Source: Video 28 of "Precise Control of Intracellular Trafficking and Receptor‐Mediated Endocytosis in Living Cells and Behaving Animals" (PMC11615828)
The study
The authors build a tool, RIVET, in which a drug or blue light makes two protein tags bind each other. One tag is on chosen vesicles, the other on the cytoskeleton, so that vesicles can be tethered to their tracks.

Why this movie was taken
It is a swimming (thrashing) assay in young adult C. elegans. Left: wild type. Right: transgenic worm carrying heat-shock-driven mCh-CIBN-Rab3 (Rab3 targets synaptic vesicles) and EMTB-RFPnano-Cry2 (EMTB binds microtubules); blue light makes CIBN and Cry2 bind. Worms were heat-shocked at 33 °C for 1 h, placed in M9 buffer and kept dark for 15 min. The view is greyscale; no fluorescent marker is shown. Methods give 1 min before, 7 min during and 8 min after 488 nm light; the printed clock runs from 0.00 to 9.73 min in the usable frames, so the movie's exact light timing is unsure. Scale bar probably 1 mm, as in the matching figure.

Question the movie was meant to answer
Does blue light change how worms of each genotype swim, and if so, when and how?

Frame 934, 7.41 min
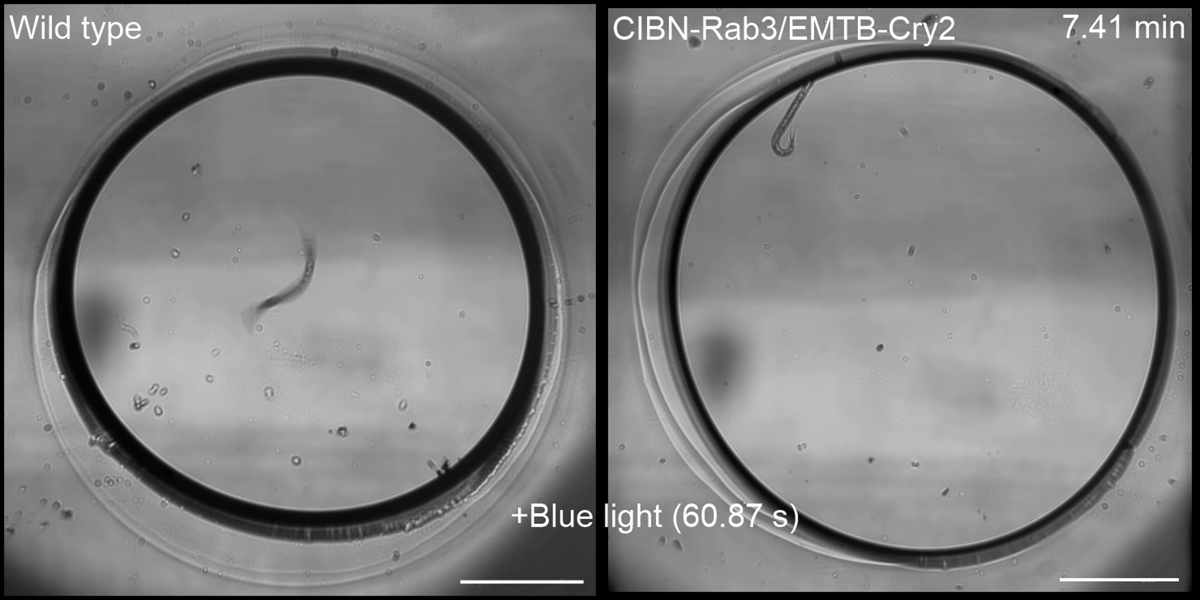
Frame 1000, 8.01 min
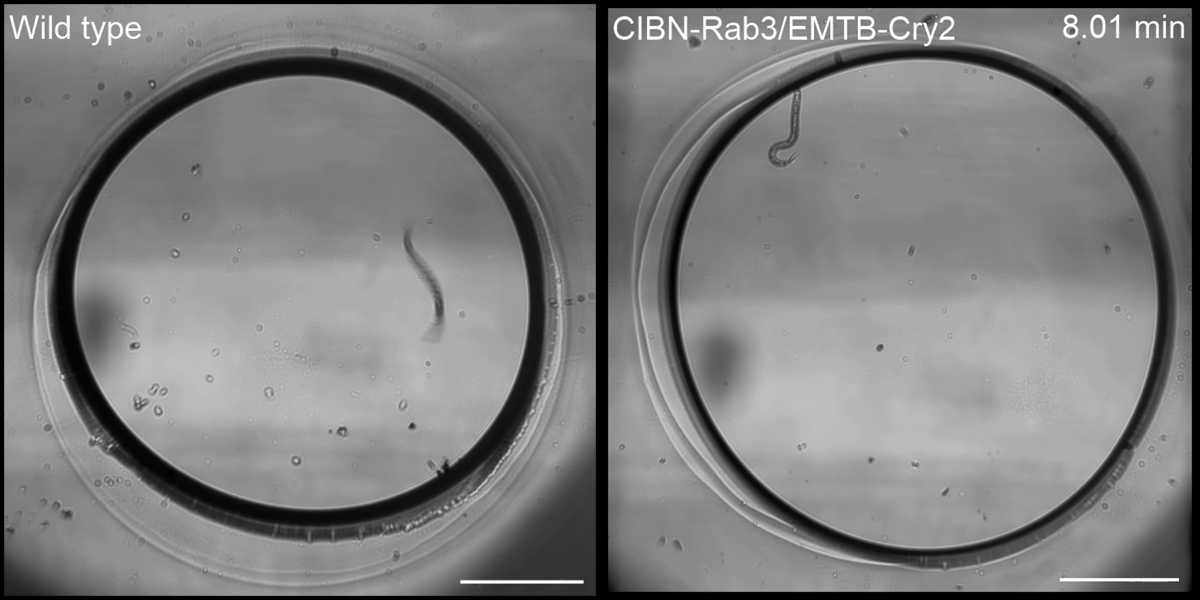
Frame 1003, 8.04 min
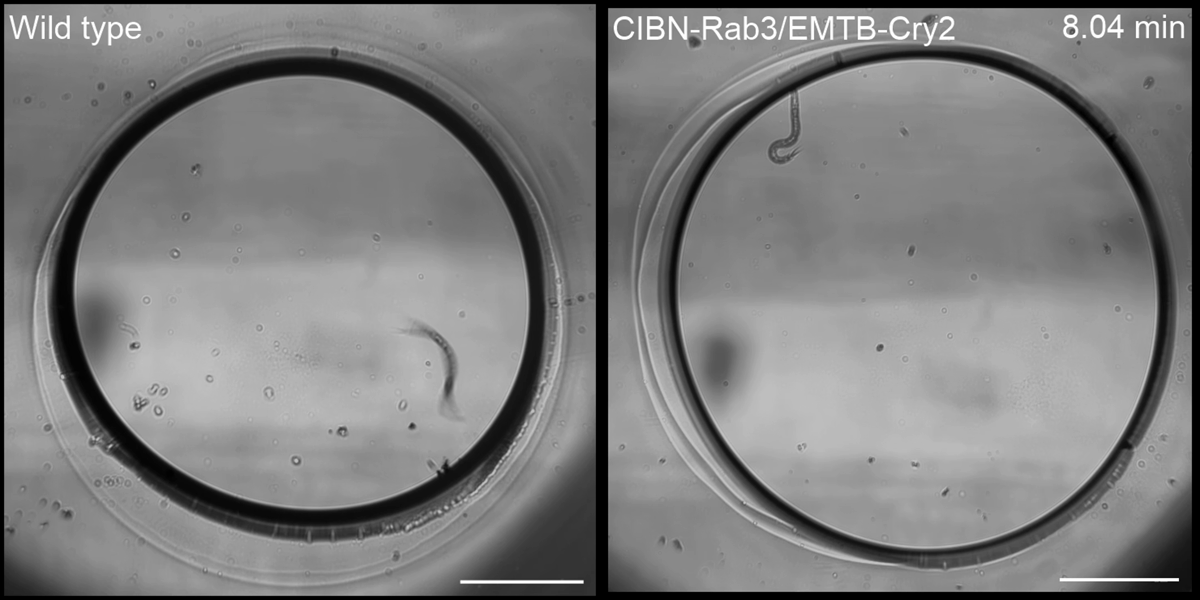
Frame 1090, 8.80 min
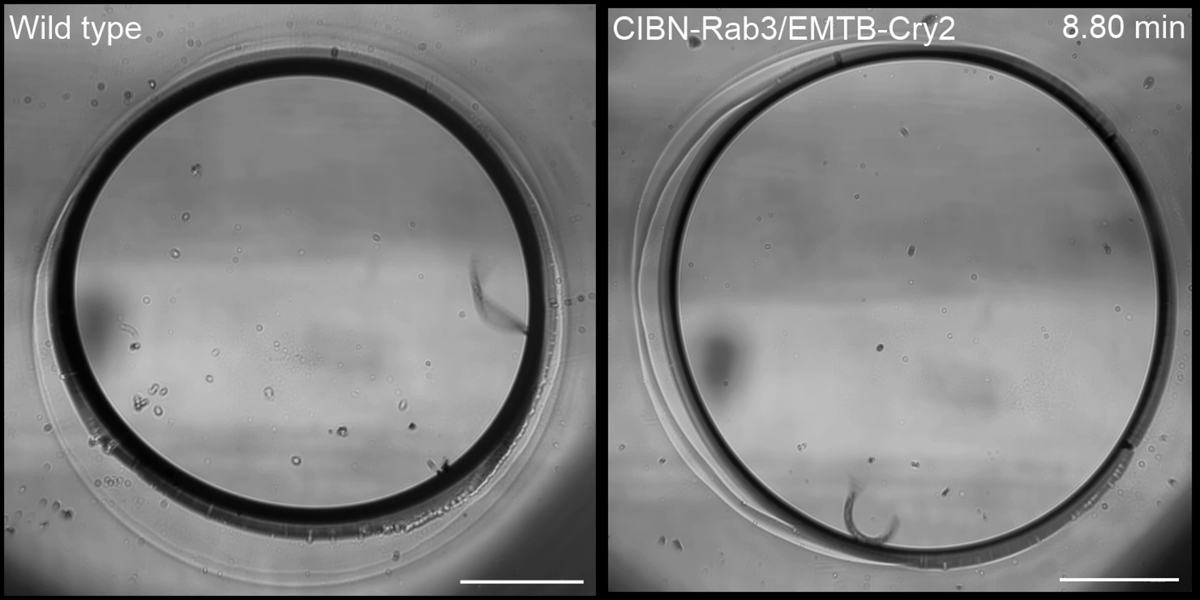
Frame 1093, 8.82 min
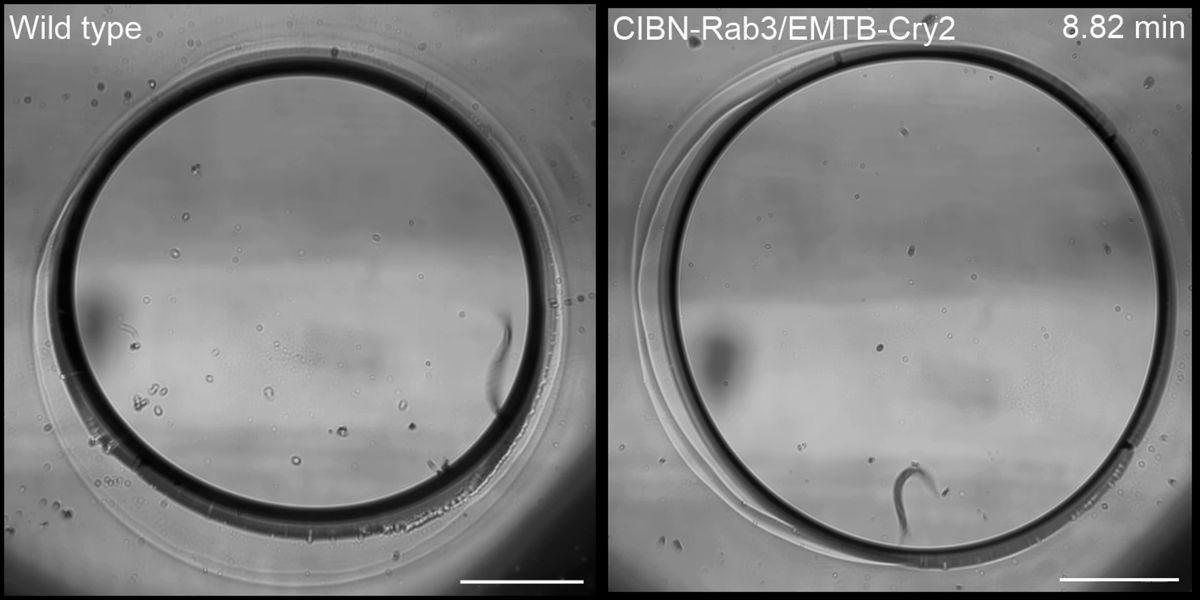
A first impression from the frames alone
Movement returns within seconds of light-off, faster than Cry2 complexes are expected to separate. Frames: the worm still holds its hooked posture at 8.01 and 8.04 min, shows several bends along the body at 8.10 min, and has left the site in a curved swimming posture by 8.41 min. The light label disappears just before. Established: Cry2 complexes generally take minutes to separate in the dark. Inference: freeing a few vesicles may suffice, the arrest may need ongoing light (for example through light sensing or a light-held quiescent state), or light-off may act as an arousing stimulus. The match to light-off is close but comes from one animal.

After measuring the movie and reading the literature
Paralysed worm stirs before the light goes off
In this one worm, swimming away does follow within seconds of blue light ending, but the body had already begun bending about half a minute earlier with the light still on, so light-off was not what started the movement.

What cannot be tested comes first: this is one worm and one light-off. Whether light-off caused or helped its recovery would need many animals, varied light durations, light left on, and vesicle imaging in the worm. None is available.

A worm carrying light-driven vesicle tethers swims for more than three minutes under blue light, then stops within one sampled step at 4.4 min and hangs from the drop edge as a hook. The first reader noticed that it bends and leaves just after light-off, and asked how this could be so fast if Cry2 complexes take minutes to separate.

The frames described are correct. The label disappears at 8.01 min and the background darkens by 8.04 min; serial bends follow and the worm is free of the edge by 8.14 min. But the still frames skipped the decisive interval. The worm starts to bend at 7.54 min, about 28 s before light-off, with label and light-on background still present. Motion in a window round it goes from 0 to as much as 1369 changed pixels, subsides by 7.77 min, returns at 7.92 min at about 600 and runs into light-off. A worm-free window stays at zero apart from the brightness step. The hook at 8.01 min is a posture left by the first bout.

Some measurements favour the first reader. Motion rises across light-off to about 1000-1250, the worm detaches only afterwards, and no bout this large occurred in the previous three minutes. Light-off may well have helped turn intermittent bends into swimming; it did not start them.

The kinetic paradox is weaker than stated. VAMP2 vesicles in COS7 cells are released with a half-time of 68 s, and Fig 5f rises noticeably in the first 10-20 s. These are not worm Rab3 vesicles. Nor does this worm represent the group: the text calls recovery gradual, and the ten-worm mean in Fig 6c rises modestly after light-off, lies near zero again, then rises clearly about six minutes after light-off (eye reading). The movie stops before that stretch.

The arrest's form is mildly interesting: a switch-like stop, a sharp bend, bouts under light and sudden resumption. Resting C. elegans swimmers are described in those terms, although wild-type worms rarely rest so early and cholinergic signalling promotes rest. Depletion with residual transmission, or sticking at the edge, remain open. The nearest tool, optoSynC, held its block throughout light and recovered over minutes.

Verdict: recovery after light is real and already reported; light-off as the trigger is not supported in this worm.

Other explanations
1. Restart caused by light-off alone (first reader). For: sustained undulation and detachment within about 8 s, motion step 294 to 1249, modest population rise. Against: two bouts with light on. About 15-20%.
2. The arrest is a bout of the known swim-rest state, made likelier by transgene plus light. For: one-step stop, held sharp bend, spontaneous bouts, sudden restart; published resting swimmers hold a 'sharply-bent posture', 'ceased and resumed suddenly', with inactive times up to hundreds of seconds. Against: wild-type rest fraction is only about 0.02 in the first 90 min, high cholinergic signalling promotes that rest, which is opposite to vesicle block, and the population decline in Fig 6c is gradual. Untested; about 25%.
3. Light-sensing or stress-linked quiescence. For: quiescence for tens of seconds after blue light, commoner after stress; these worms were heat-shocked. Against: arrest came 3.4 min after light-on and lasted over 3 min, no reaction at light-on, wild type unaffected. About 10%.
4. Mechanical sticking at the drop edge. For: one end meets the edge throughout, and recovery coincides with release. Against: the free body is also motionless; does not explain the population drop. About 10% as full cause.
5. Plain transmitter depletion (the authors' view) with residual transmission allowing bouts under light. For: Fig 6c mean is not flat zero during light. Against: stop is one-step here. About 35-40%; not separable from 2 with this movie.
6. Clock, splice or brightness artefact. The worm-free window is silent and the clock runs 7.51 to 7.54 min over the restart. Below 3%.
Rivals 2-5 concern what the arrest is; rival 1 concerns what ended it, so the figures need not sum to 100.

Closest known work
Nearest: PMC9763335 (opened), optoSynC. CRY2 vesicle clustering stops worm swimming and recovers in the dark with tau_off about 6.35 min, full in 15-20 min. Same: light-gated vesicle capture, swimming assay, reversibility. Differs: CRY2olig homo-clustering, onset in seconds, inhibition held as long as light was applied. It also reports that CRY2-CIBN vesicle capture did not alter swimming in its hands.
PMC7478975 (opened): episodic swimming with sudden stops and starts and a sharply bent resting posture. Same: posture and switch-like timing. Differs: no optogenetic tethering, days-long assay.
PMC2834598 (opened): swim quiescence lasting minutes, promoted by cholinergic signalling or GABA loss; wild-type fraction 0.02 in the first 90 min.
PMC7057961 (opened): quiescence after blue light, commoner under stress; lasts tens of seconds.
PMC13110406 (abstract only): blue light arouses ivermectin-paralysed worms through LITE-1; a lead for movement during light.
PMC5601944 (abstract only): CRY2-CIB1 interactions; no kinetic value taken.
Left as new: only that 1 worm bent in two bouts under continued light before escaping, which is an anecdote.

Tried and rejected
Whole-panel segmentation after median subtraction failed: the arrested worm was absorbed into the background and shadows were tracked; replaced by high-pass frame differencing in a worm window with a worm-free control. That measure does find a known positive: the same worm swimming through the window before the arrest (1777-2482 px). Two label-detection attempts failed; the label was read by eye. The first script ran out of memory. Frame decorrelation in Videos 26 and 21 rises over tens of seconds after light-off, with one-frame spikes at label changes; too crude for a half-time, so published values were used. A light-on startle was looked for and not found.

